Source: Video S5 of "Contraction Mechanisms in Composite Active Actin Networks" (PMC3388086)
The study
The authors mix purified actin, myosin-II filaments and crosslinking proteins in a test-tube system without cells. They compare fascin, which bundles actin filaments in parallel (polar), with cortexillin-I, which crosslinks them without a fixed polarity (apolar), and a mixture of both, from the molecular to the macroscopic scale.

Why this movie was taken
It is the fascin-only sample with motors, at low actin concentration, viewed at the microscopic scale. It contains 3 µM actin, 1 µM fascin and 0.1 µM myosin-II (rabbit muscle actin and myosin, recombinant human fascin), with ATP kept constant, in a sealed chamber. Only actin is labelled, with Alexa Fluor 488-phalloidin; myosin and fascin are not visible. The colours, dark blue through green and yellow to white, appear to be a brightness scale for this one label. Single panel; each frame is a projection of a 50 µm deep confocal stack. The movie opens with a title card. The printed clock, apparently minutes:seconds, reaches 54:54. Scale bar 100 µm.

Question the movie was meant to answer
What structures does actin form in the presence of fascin and myosin-II, and do their arrangement, size and position change over time?

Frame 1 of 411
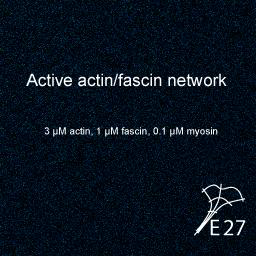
This is a cell-free contractile system built from three proteins. Actin assembles into polar filaments, and fascin, here one per three actins, ties them side by side with their barbed ends pointing the same way, making stiff parallel bundles. Myosin-II self-assembles into bipolar filaments whose heads use ATP to walk toward barbed ends. Within a uniformly polar bundle, a motor filament should mostly travel along it. Where it bridges bundles of differing orientation, it can slide them past one another and pull them together. Other work shows that fascin detaches under load, so connections between bundles may break and reform. Phalloidin stabilises the labelled filaments, so later changes should mainly reflect bundling, transport and rupture rather than filament turnover.

The experiment asks whether sparse polar bundles, at one myosin per thirty actins, pull into a connected contracting network or only into local, mobile clusters, and whether ATP keeps these rearranging.

The frame is a title card, and behind its text no bundle or cluster is resolved, only faint, even speckle. That would fit actin still dispersed as fine filaments or not yet polymerised, but it could equally be detector noise, so the starting state is not established yet.

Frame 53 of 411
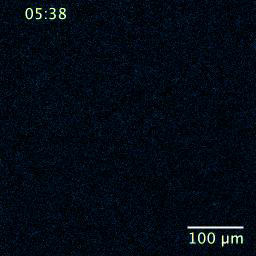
Over the first five and a half minutes of the printed clock, the actin builds nothing large or dense enough to resolve. The phalloidin signal stays even, with no bundle or cluster standing out, but it dims steadily by about a fifth. Since this fading precedes any visible bundle, bleaching or actin leaving the imaged depth could explain it as well as assembly. The slight unevenness at 05:38 is too close to the speckle to count as early clustering.

This argues against the proteins snapping together into a contracting network as soon as they are mixed. Actin is probably still nucleating and elongating, with fascin joining filaments into bundles too thin to see here. Myosin may already be pulling on them, but motor forces can gather material only once filaments are long enough and linked enough to pass the force on. The frames cannot separate slow polymerisation from slow bundling, since dispersed filaments and very thin bundles would both look like this.

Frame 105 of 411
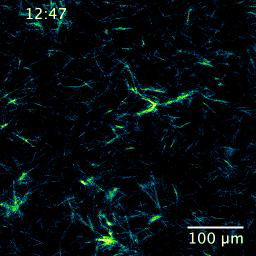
Fascin bundling has now become visible, and the bundles are starting to be gathered into clusters. Short, faint actin fibres emerge from about 06:30, and by 10:27 many are distinct, straight, separate bundles tens of micrometres long. Single filaments are usually shorter than that, so these probably contain many overlapping filaments. The haze between them keeps fading, but at no faster a rate than before bundles appeared, so it is weak evidence that they draw in dispersed filaments.

Gathering follows: a first small clump shows at 10:43, ragged star-like clumps from about 11:25, and by 12:47 larger star-like clusters with projecting bundles and a branched, sharply angled assembly over 100 µm across. Fascin alone could explain the straight bundles. The clumps, and the changed layout between frames, suggest that myosin is bridging bundles of differing orientation and pulling them together; in similar gels without ATP, only small clusters form (PMC3162599). Unseen motors, flow and chance encounters leave this unproven. Many bundles remain apparently unconnected, so contraction looks local so far, with no continuous network spanning the field.

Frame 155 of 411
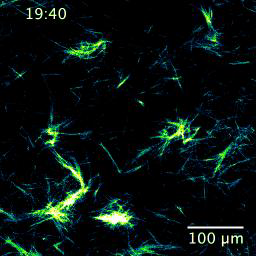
The bundles are now coarsening: myosin is probably pulling fascin bundles into fewer, larger, denser clusters, while the space between them empties. One loose tangle roughly 120 µm across at 15:08 does two things at once. Its denser half condenses into a spindle about 70 µm long by 16:30, then changes little in size up to 19:40 as the whole cluster shifts position. Its looser half draws away, the strand between them thinning until it parts at about 17:20. Shrinkage of the dense half fits motor sliding, while the parting fits links that yield under pull, so part of the tangle's shortening is division, not contraction.

Merging follows. The released half fades, then thickens by 18:09 into what is probably the fan-shaped cluster. At about 18:51 its stem meets a separate bundle array, and by 19:40 they form a bright, sharply bent assembly about 140 µm across. Clusters travel at roughly 0.3 to 0.5 µm/s, close to the fastest runs of 0.6 µm/s in similar gels (PMC3162599), although much of this motion is shared and could be flow. Some actin may also have drifted into the imaged depth. Dark gaps between clusters support contraction that remains local.

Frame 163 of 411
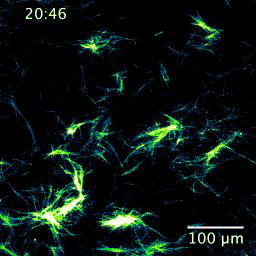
Myosin is probably both tightening clusters and breaking the weak links between them. Beside the bent assembly, a small star-shaped cluster touches the tip of the upper arm until about 20:05, then splits: one part stays on the arm as a cap, while the other compacts and moves off, leaving a gap of roughly 40 µm by 20:46. Tension pulling from both sides could do this if fascin detaches under load, as other work shows, though separate drift of loosely joined parts could look similar.

The open, star-like cluster to its right realigns instead. Its bundles stay ragged until about 20:21, then swing within half a minute into a dense, wedge-shaped sheaf, as expected if motors slide bundles until fascin can join them side by side.

The dense spindle keeps its core of about 70 µm while the loose bundles above it fold down, so compacted clusters still capture neighbours. Merging is therefore not one-way: clusters also divide.

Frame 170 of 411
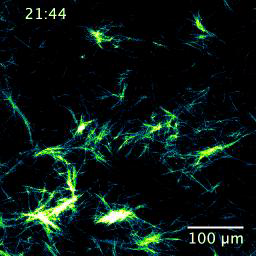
Alignment into a sheaf proves reversible: the central wedge-shaped sheaf, dense until about 20:54, loosens by 21:03 and opens by 21:19 into many separate, partly curved bundles. By 21:44 only a short bright core, about 30 µm long, remains among dispersed fragments. This weakens my earlier suggestion that fascin had fixed its bundles side by side; they were probably only loosely coupled. Motors sliding bundles past one another, or pulling them outward toward neighbours while fascin links give way, could take it apart. Rotation or movement partly out of the imaged depth could also dim it.

Compact clusters fare differently. The dense spindle holds its core of about 70 µm, and the small star-shaped cluster stays compact while its long side arm shortens, perhaps being reeled in. In the bent assembly, the upper arm stays split into two parallel strands, and its link to the cap thickens until about 21:27, then weakens again without breaking. Stability therefore seems to depend on how densely a cluster is packed and linked. This agrees with similar gels at high ATP, where large, highly crosslinked aggregates resist disruption while small, weakly linked structures are torn and rearranged (PMC3162599).

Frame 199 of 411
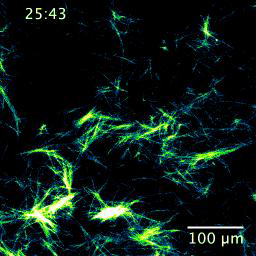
Local contraction gives way to linking, and then the arrangement largely holds. Until about 23:48, the dispersed bundles between the small star-shaped cluster and the open central array line up into straighter, brighter strands. The cluster itself elongates into a short rod, and crossing bundles join it to the central array as a chain about 180 µm long. Myosin probably slides and rotates neighbouring bundles until fascin can tie those with matching polarity, so the loosened actin is being reused.

This is also when the system slows most clearly: typical speeds fall from nearly 0.2 µm/s to about 0.1 µm/s or less, and from 23:48 to 25:43 the chain barely shortens. With ATP kept constant, fuel loss is unlikely; opposing pulls may balance, motors may be running along polarity-sorted bundles without drawing them inward, or clusters may have settled against the chamber wall and stuck.

The bent assembly keeps its cap through a curved strand. A long bundle that reached the cap separates, by tension or drift. The dense spindle stays compact. Connections now extend further, but dark gaps still interrupt the network.

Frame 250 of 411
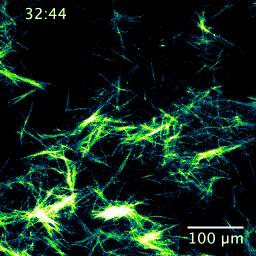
The system is now connecting and accumulating more than contracting: large clusters mostly hold their places while fascin bundles between them become bridges. The small clump beside the chain draws out from about 26:49, joins the chain's rod-like end by about 29:18, and persists as a curved strand. Finer bundles span the gap between that end and the cap, and this pair draws about 6 µm closer. Between about 31:00 and 31:45 a straight strand some 80 µm long appears from the chain toward the spindle's spur.

At the field's edge, a long bundle swings roughly 45° while staying nearly straight, mostly by 30:24. That fits a stiff fascin bundle pulled or pivoting at its hidden end, though flow could contribute.

The total actin signal rises by roughly 40%, and the brightest part of the spindle lengthens from about 60 to 70 µm. Rearrangement alone would not readily add so much signal, so actin is probably entering the imaged depth by settling or flow and being captured there. The chain itself does not shorten, so these links either carry balanced tension or too little force to move dense clusters. Large empty regions remain.

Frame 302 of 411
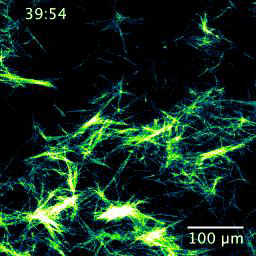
The clusters have nearly stalled, and the gain of actin has slowed: the total signal rises by only about 15%, mostly as finer bundles in the meshes. The chain keeps its length, the bent assembly keeps its shape, and distances between the large clusters stay constant to within about 2 µm. They shift together by roughly 5 µm, which looks more like drift than contraction. With ATP kept constant, myosin may still be walking, but along polarity-sorted bundles or against balanced pulls and dense fascin links, so that little net sliding follows. Unseen motors make this a guess.

Movement persists mainly where bundles are loosely held. The long bundle at the field's edge swings about 10° further toward horizontal. A steep free bundle meets the curved strand at the chain's end by about 34:20 and continues it as a smooth tail, which then kinks sharply at about 38:46. Capture followed by local bending or detachment would do this, though overlap in depth could mimic it.

The bridges neither snap nor draw the dense clusters together, and large gaps remain, consistent with local rather than network-wide contraction.

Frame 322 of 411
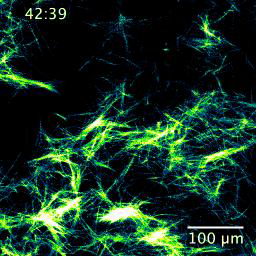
The system stays close to mechanical arrest, with dense clusters neither contracting nor being drawn together. The spindle keeps its spacing from its neighbour to within a micrometre, the chain keeps its length, and the bridges between clusters persist. The upper arm of the bent assembly keeps the same width and density, so its fascin links show no sign of yielding. Most structures shift gradually by about 5 to 8 µm in roughly the same direction, so this is mainly drift rather than motors closing gaps.

Actin is still gained: the signal rises by a further 8% or so in under three minutes, most in the fine mesh beyond the chain. Clusters that no longer contract therefore still collect bundles, by capture or settling.

Loose bundles keep moving. The long bundle at the field's edge reverses its swing and tips back by several degrees, so it is still pivoting freely at its hidden end. Above the chain's end, a thin bundle lines up with a short free one at about 41:56 and is gone by 42:21.

Lasting bridges without shortening fit balanced pulls, polarity-sorted bundles or clusters held at a surface, but unlabelled myosin leaves these indistinguishable.

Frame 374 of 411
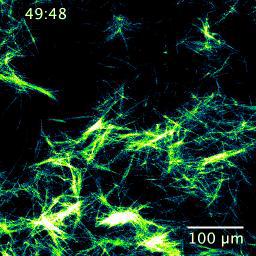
The network stays locked in its larger structures, and its gain of actin has now stopped: the total signal levels off after about 43 minutes. Supply from outside the imaged depth may be exhausted, or arrival and loss may balance. The chain and bent assembly keep their dimensions and shift together by 5 to 10 µm, mostly drift. Only the spindle and its neighbour draw slightly closer, by about 5 µm, where thick strands join them.

Loosely held bundles keep rearranging. The field-edge bundle tips back nearly 10° further. Near the chain's end, a thin strand meets the short free bundle between about 44:15 and 45:45, forming a bent arch. By 47:00 the thin strand has gone and the free bundle lies flatter, so the contact was brief. The small V-shaped clump at the end of the mesh loosens into a thinner, straighter strand, perhaps as motors or strain separate weakly linked bundles.

The isolated faint star brightens in two abrupt steps, near 43:00 and 48:15, partly dimming between them. Bundles swinging into the imaged depth would do this. Its signal also ends more concentrated, so some inward pulling by myosin remains possible.

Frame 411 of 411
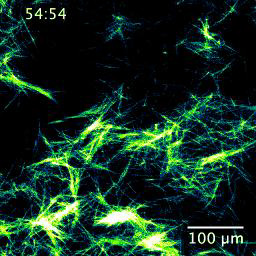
The network ends its first hour nearly arrested, still as local clusters rather than one contracting sheet. The dense spindle keeps its length, the chain and the spacing between clusters do not change measurably, and the bridges hold, while most structures shift together by about 4 µm, again mostly drift. The total actin signal also stays level, so neither contraction nor accumulation continues on a large scale.

Reorganisation continues where bundles are free to turn. Beside the rod-like end of the chain, fine bundles line up into a brighter strand from about 51:30, and by 54:54 it lies in line with a nearly horizontal bundle that has turned by roughly 15°, forming an extended arm. Myosin probably slides such bundles until fascin can join them, though overlap in depth could mimic a connection. The field-edge bundle, in contrast, has almost stopped turning.

The isolated faint star slowly dims without spreading, so its bundles are not visibly released; gradual bleaching or a small movement in depth would explain this. Dense packing thus appears to stabilise clusters, while loose bundles keep rearranging, but without labelled motors the cause of the arrest remains open.

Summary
Fascin ties actin filaments into stiff, polar bundles, and myosin-II, fuelled by ATP, probably slides bundles of differing orientation past one another and gathers them. No bundles were resolved through 05:38. Faint fibres emerged from about 06:30, distinct straight bundles by 10:27, a first clump at 10:43, and larger star-like clusters by 12:47. From about 15:08, half of a loose tangle condensed into a dense spindle about 70 µm long, while its other half broke away and probably joined a bent assembly.

Gathering was not one-way: around 20:46 a small cluster split, and by 21:44 a dense sheaf had opened into loose bundles. Some lined up again, and by 23:48 formed a chain about 180 µm long. Motion fell sharply between about 20 and 25 minutes; after 25:43, distances between large clusters changed by only a few micrometres. Fine bundles then bridged the clusters, and the actin signal rose until about 43 minutes, then levelled off. Loose bundles kept turning until 54:54. The arrest could reflect balanced pulls, polarity-sorted bundles, dense linking or settling onto a surface; unlabelled myosin leaves this open.

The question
The movie answers this partly. It shows clearly that actin forms straight bundles and then star-like, spindle-shaped and bent clusters, tens of micrometres to about 140 µm across, separated by dark gaps (10:27–19:40). These clusters rearrange, merge and split up to about 21:44, then nearly stall by 25:43 and become bridged (32:44, 39:54, 54:54). No field-wide contraction was visible. The movie does not show what drives each change: myosin and fascin are unlabelled, no motor-free control is shown, and projecting 50 µm of depth can mimic contacts or hide movement. It cannot show whether arrest is permanent or how larger samples behave. Companion recordings at the same actin concentration show compact dots with cortexillin and clumps with both crosslinkers, without long straight bundles, so this architecture depends on the crosslinker.

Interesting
1. A dense sheaf opened within about a minute (20:54–21:44), while the nearby spindle persisted and grew for over half an hour. Packing or polarity order may decide which clusters survive; other work on fascin gels also finds that highly crosslinked aggregates resist motors at high ATP (PMC3162599). The contrast is clear, the cause uncertain. Polarity markers, labelled fascin and varied fascin concentration could test it.

2. The large structures nearly stalled although ATP was kept constant. Motors may walk along sorted bundles without sliding them, opposing pulls may balance, or clusters may be stuck to the chamber. I am fairly sure of the stall, not of its cause. Labelled myosin would show whether motors still move; cutting a bridge with a laser would show whether its ends recoil, as tension predicts.

3. The actin signal roughly doubled between 20:46 and 42:39, mostly after motion had slowed, then stayed level. Companion cortexillin and mixed recordings dim over the same period, so a gain common to all recordings is unlikely. Actin probably entered the imaged depth, by settling or flow; the display scale makes the exact amount uncertain. Imaging the full chamber depth and measuring total actin signal, with and without myosin, would test this.

